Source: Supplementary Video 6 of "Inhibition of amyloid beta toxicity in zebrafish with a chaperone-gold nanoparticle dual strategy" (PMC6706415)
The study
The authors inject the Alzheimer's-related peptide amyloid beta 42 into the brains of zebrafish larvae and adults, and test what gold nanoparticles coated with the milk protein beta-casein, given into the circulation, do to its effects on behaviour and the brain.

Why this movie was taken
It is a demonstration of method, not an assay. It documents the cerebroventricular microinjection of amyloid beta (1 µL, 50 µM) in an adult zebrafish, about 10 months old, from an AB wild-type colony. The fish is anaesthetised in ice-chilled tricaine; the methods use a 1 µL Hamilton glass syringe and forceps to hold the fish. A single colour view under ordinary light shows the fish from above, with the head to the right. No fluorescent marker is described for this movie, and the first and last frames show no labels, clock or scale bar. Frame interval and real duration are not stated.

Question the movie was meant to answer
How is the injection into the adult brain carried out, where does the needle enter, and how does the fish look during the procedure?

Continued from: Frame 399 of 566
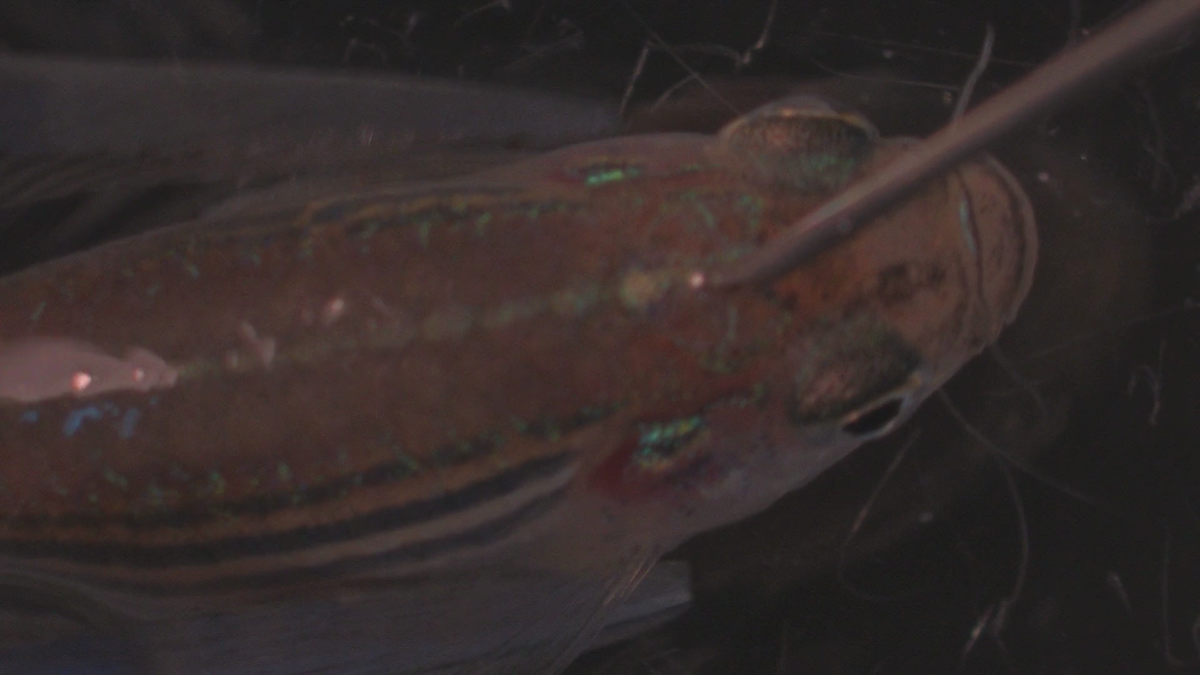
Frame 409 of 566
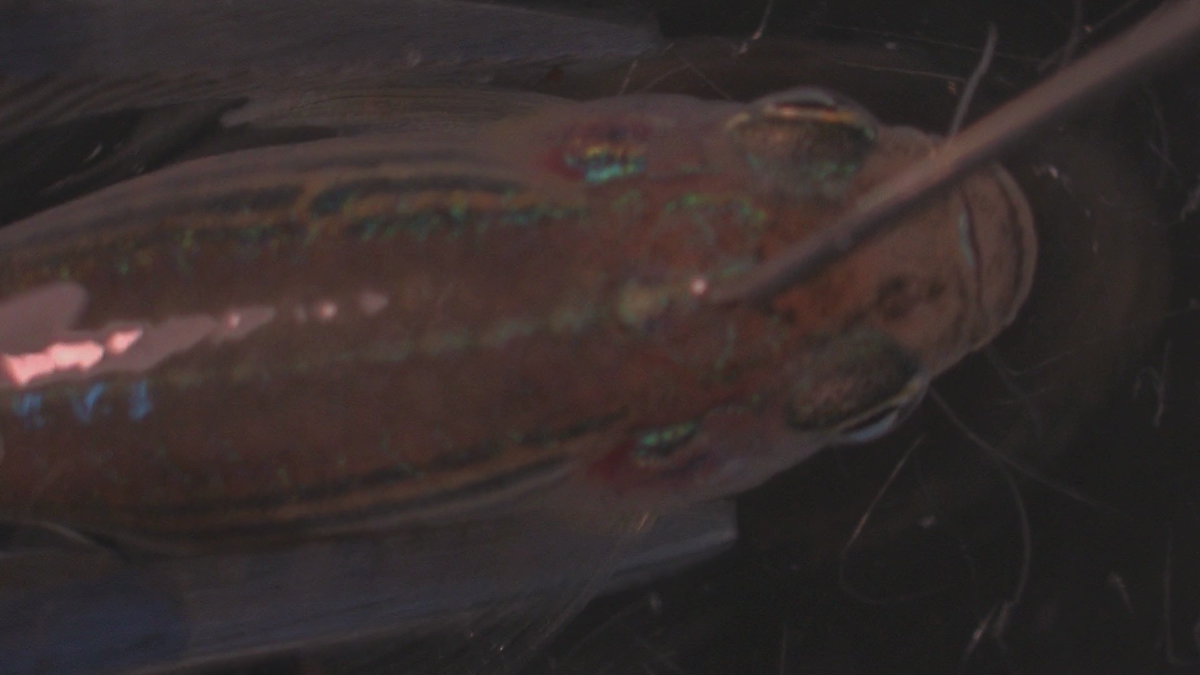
The anaesthetised fish keeps rolling smoothly back toward upright, and its head turns around a nearly fixed needle. The far forceps arm now stands clear of the far flank, leaving the far pectoral fin uncovered, so one side of the body is unsupported. The far flank's pigment stripes and the far gill cover come steadily into view while the near flank's stripes slip out of sight, so by the end both gill covers show almost equally. The snout hardly moves and no C-bend or tail beat appears. The body resettling as the grip opens fits better than a reflex, and the needle may be acting as a pivot.

Red, probably gill, tissue appears behind the far iridophores simply because that side turns toward view. Unlike the repeating crescent of the opening frames, this is a single slow exposure and not a breath.

The needle's dark end stays on the midline over the probable optic tectum, consistent with firm contact or lodging. Depth remains hidden, and no fresh blood or backflow appears, so amyloid beta delivery is still unconfirmed.

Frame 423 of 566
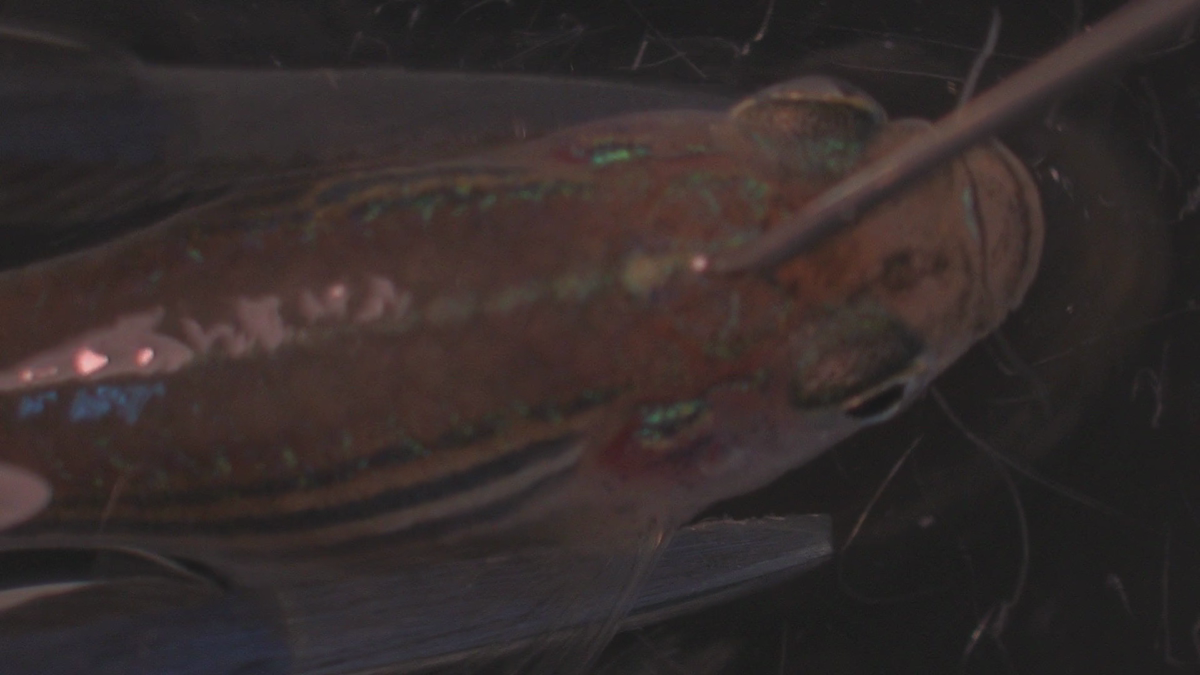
The fish is being re-gripped and turned, so its latest movement is imposed rather than its own. The forceps arms along both flanks slide toward the head. The near arm advances mostly early and then stops beside the gill cover, while the far arm closes back on the far flank and covers the far pectoral fin by the end. As they advance, the body rolls back the other way: the near flank's stripes and more of the near gill return to view as the far stripes narrow. The trunk behind swings slightly toward the near side.

The limp trunk shows no C-bend or tail beat against the grip, consistent with anaesthesia. Head and needle end shift together toward the far side, keeping the same midline site over the probable optic tectum. This favours firm contact or lodging, but neither depth nor amyloid beta release can be read, and no bleeding appears.

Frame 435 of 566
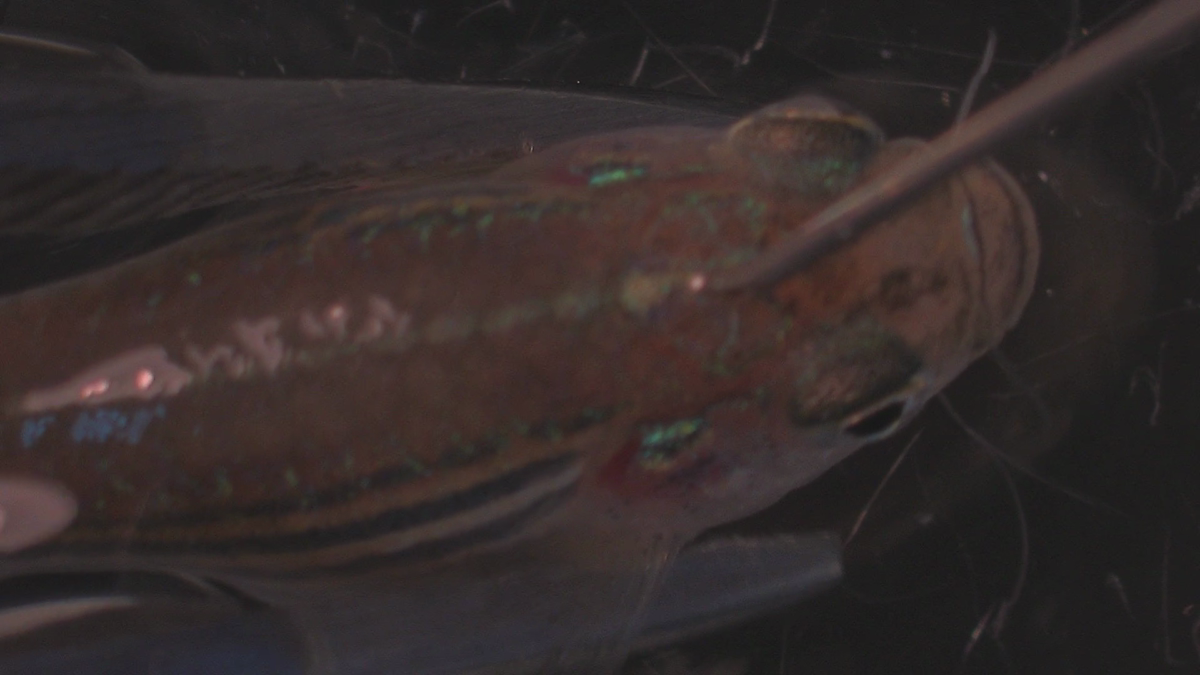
The anaesthetised fish is still being carried by the operator's grip and adds no movement of its own. After very little change early in the interval, head, trunk and both forceps arms drift together toward the near side, most clearly in the later part. The fish shows no C-bend or tail beat and little further roll, so the turning has largely stopped and the forceps now seem to be holding the body steady against the needle.

The needle end follows the same drift and keeps its place beside the same midline highlight, over the probable optic tectum. Because fish, forceps and needle shift together, this again fits firm contact or lodging, but an operator moving both hands in step could produce it too, so it adds little about depth. The skin there shows no bleeding, swelling or backflow, and amyloid beta release remains unconfirmed. The red gill margin changes too little to indicate breathing.

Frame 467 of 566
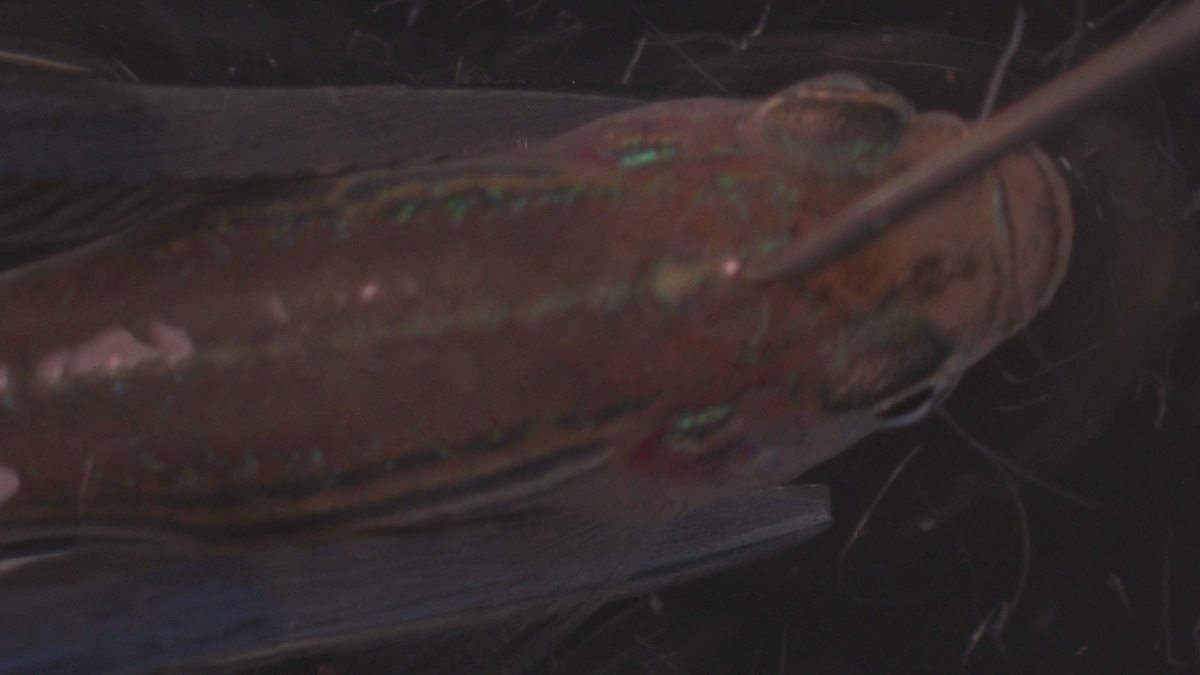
The limp fish is still being repositioned within the forceps while its brain stays lined up with the needle. At first the trunk swings slightly toward the near side while the head barely moves. Head and trunk then slide snoutward and toward the far side, fastest near the end, and the near flank's pale stripe narrows as the body rolls modestly toward upright. The near forceps arm ends closer to the gill cover and flank, so a tightening grip is the likeliest driver; no C-bend or tail beat suggests a muscle response.

The needle end travels with the head and keeps its place beside the same midline highlight over the probable optic tectum. This again favours contact or lodging without showing depth. One microlitre is probably large relative to the adult ventricles, so fast delivery could force fluid back along the track, but no backflow, swelling or fresh bleeding is visible. The solution could be entering unseen or not yet released, so amyloid beta delivery remains unconfirmed.

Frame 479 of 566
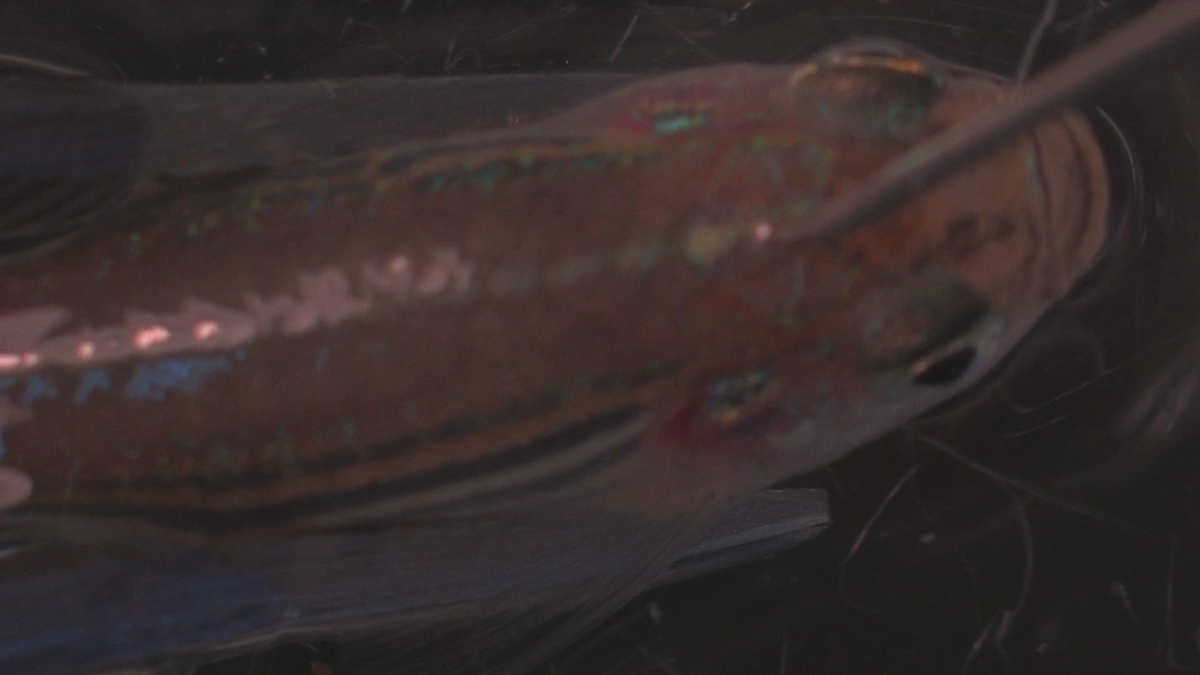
The limp fish is carried farther snoutward and toward the far side with the needle still on its brain. It moves in two steps with a near pause between them, while the near forceps arm barely moves. A fixed grip therefore does not explain the travel, and the needle is probably pulling the head along. The step-like pace could suggest a muscle twitch, but trunk and head travel together without a C-bend or tail beat, so passive movement remains likelier.

The near pupil and pale flank stripe become more exposed, indicating a slight roll that partly reverses the last one; eye rotation in its socket cannot be excluded. Glare spreads along the back and a fluid edge rings the snout, so the body is probably being lifted through the fluid surface.

The needle end and adjoining highlight keep their place on the midline over the probable optic tectum, although the head has travelled far across the dish. Contact or lodging is the simplest reason. No new bleeding, swelling or backflow shows beside the shaft, so amyloid beta release remains unconfirmed.

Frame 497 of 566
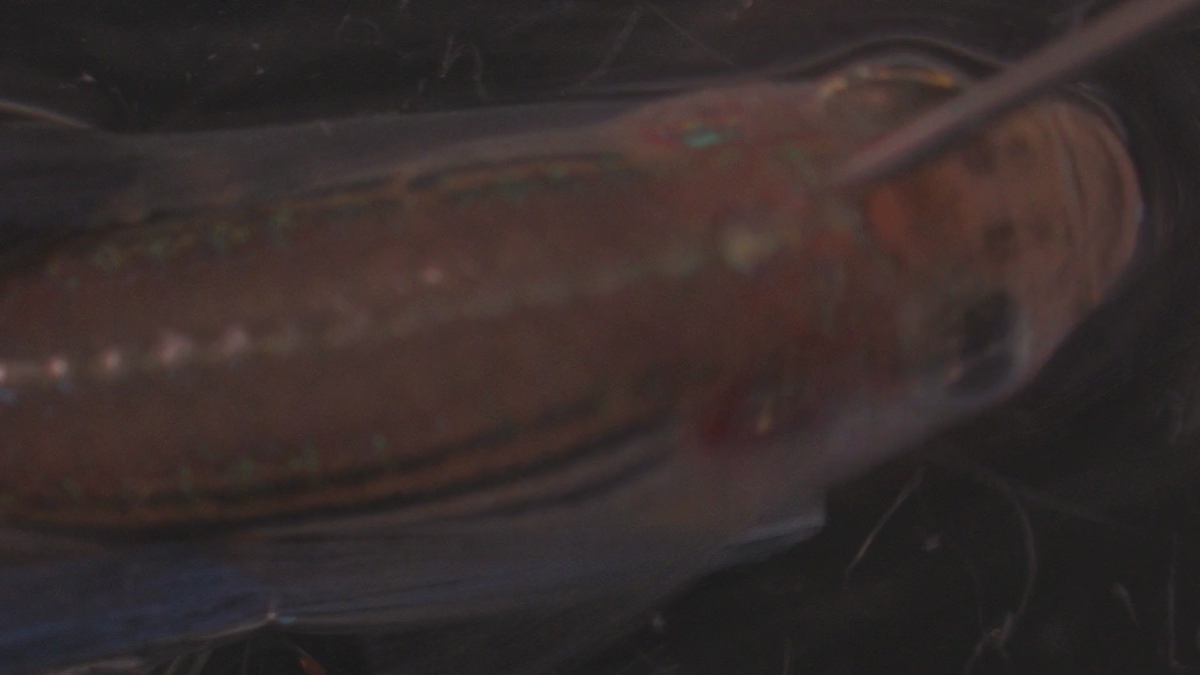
The needle has almost certainly been holding the head and now comes free. Until frame 496 the needle draws the head snoutward and toward the far side while the trunk hardly shifts sideways, with the needle end and adjoining highlight still at the midline. Between frames 496 and 497 the two part: the head springs back toward the near side and blurs, the needle end lies off the midline toward the far side, and the highlight disappears. This one-frame recoil, after more than a hundred frames in which the needle site stayed fixed on a moving head, fits a tip lodged in skin and probably thin skull, then pulled out. Firm friction on wet skin is a weaker alternative. It still does not show how deep the tip went.

The glare along the back fades mostly before this, so the back is probably sinking into the fluid film.

No C-bend or tail beat appears, so elastic recoil of pulled tissue fits better than muscle. Blur hides the puncture site in this last frame, and amyloid beta delivery remains unconfirmed.

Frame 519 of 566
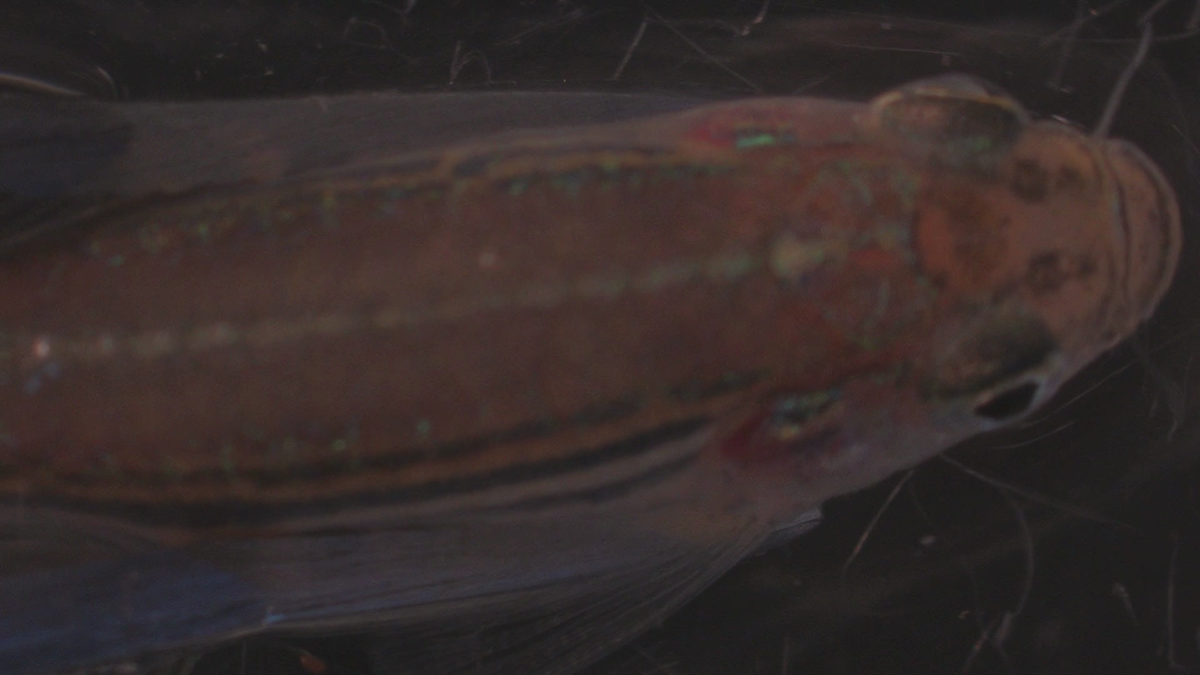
The needle has left what is probably a small, blood-marked puncture. The needle leaves over the far eye early in the interval and is soon out of view. Between the redder patch and the pale spot at the back of the head, where the needle end had rested, a small red spot now lies just on the near side of the midline. The same skin showed no such spot before the needle came; there it was dull, with reflective iridophores along the midline. Blood in a breach of skin or skull is the likeliest cause, though bruising or dilated vessels beneath could look alike. No streaming blood or fluid backflow appears. The spot supports entry through the surface over the probable optic tectum, but not arrival in the ventricle or release of amyloid beta.

The fish shows no swimming or struggle, so anaesthesia outlasts the needle's stay, although the forceps still lie along both flanks. Late on, it slides snoutward past a near forceps arm that hardly moves, its far gill cover turns more into view, and the fluid edge around the snout fades. With no C-bend or tail beat, resettling in a loosened grip is likelier than muscle.

No strong, regular gill or lip beat like that of the opening frames has resumed.

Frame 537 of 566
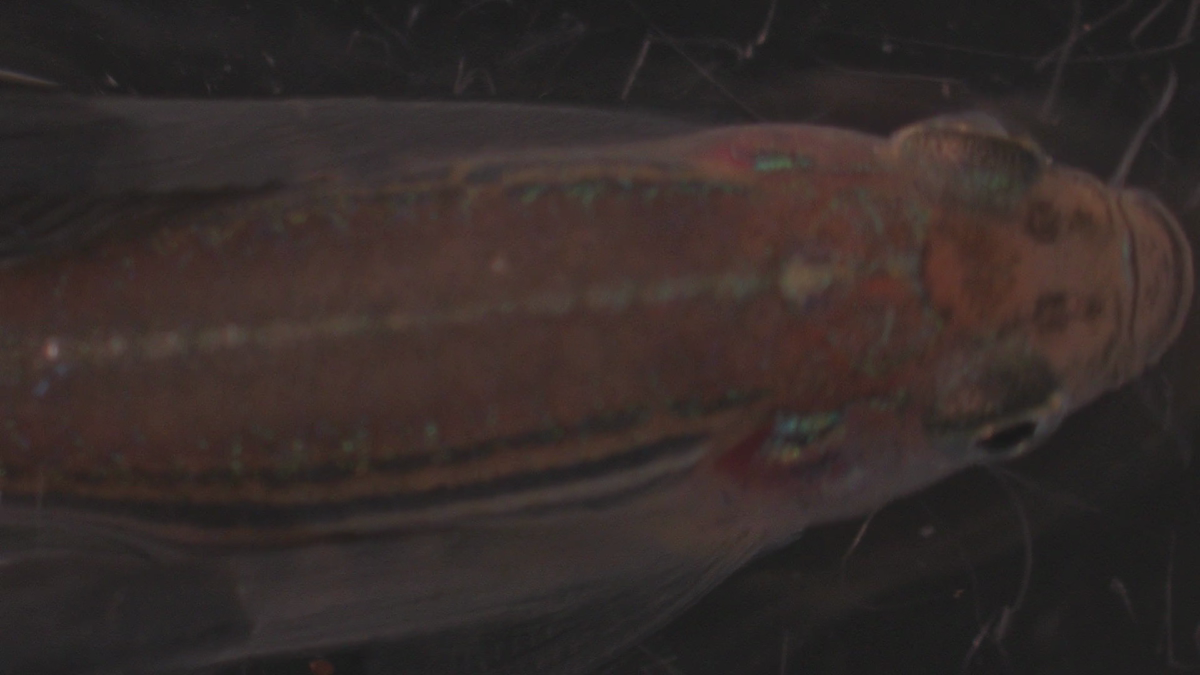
The fish stays limp in the forceps and shows no recovery of swimming or balance. It hardly moves for most of the interval. Then, near the end, its head swings toward the near side while the mid-trunk shifts less. The midline stays almost straight, so the visible body turns nearly as a rigid piece, and the near forceps arm shifts in the same frames. The near pupil narrows, suggesting a slight roll toward upright. Movement of the operator's grip fits better than a muscle-driven C-bend, but a weak tail beat outside the frame cannot be excluded.

The small red spot at the needle site persists with about the same size, and no swelling or leaking fluid appears around it. If it is blood, bleeding has stopped or is very slow, as expected of a fine track that clots or is closed by elastic skin. Whether amyloid beta reached the ventricle remains unseen.

No strong, regular breathing beat is visible at the gill cover or lips. Slow, shallow breathing could be missed in so short an interval.

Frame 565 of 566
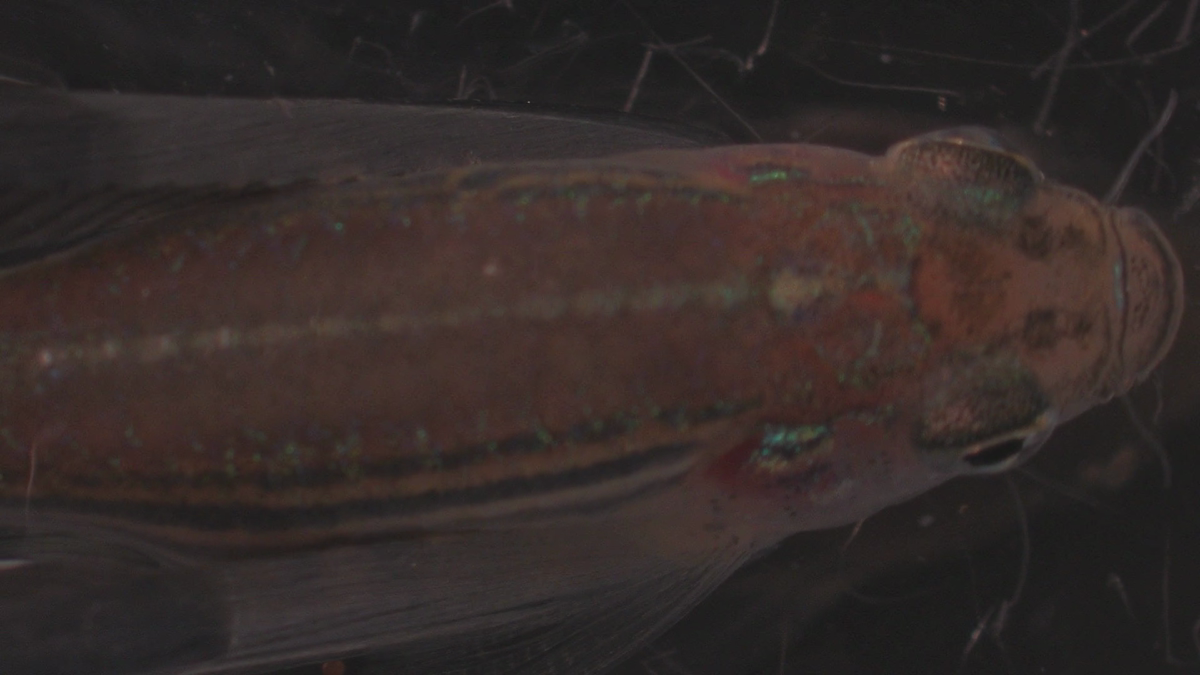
The fish remains limp to the end, still between the forceps, with no swimming bout, struggle or sign of waking. It first slips tailward and drifts toward the far side, then slides back toward the near side in the last part, the head more than the trunk. The near pupil and pale flank stripe narrow, so it also rolls slightly more upright. The near forceps arm moves the same way in these steps, so the grip is the likely cause and no muscle action needs to be invoked.

The red spot at the needle site on the midline is still present, without spreading, swelling or leaking. A mark that appears exactly where the needle had been held, and stays there as the head tilts, is best explained by a small puncture with a little blood. The lips and gill margins show no strong, regular beat, so breathing has not visibly returned to its opening strength; shallow breathing could be missed.

The movie therefore supports a midline entry behind the redder patch between the eyes, over the probable optic tectum, with minimal surface bleeding. Ventricular entry, amyloid beta release and recovery from tricaine are not shown, and any effect on neurons or behaviour must come from other experiments.

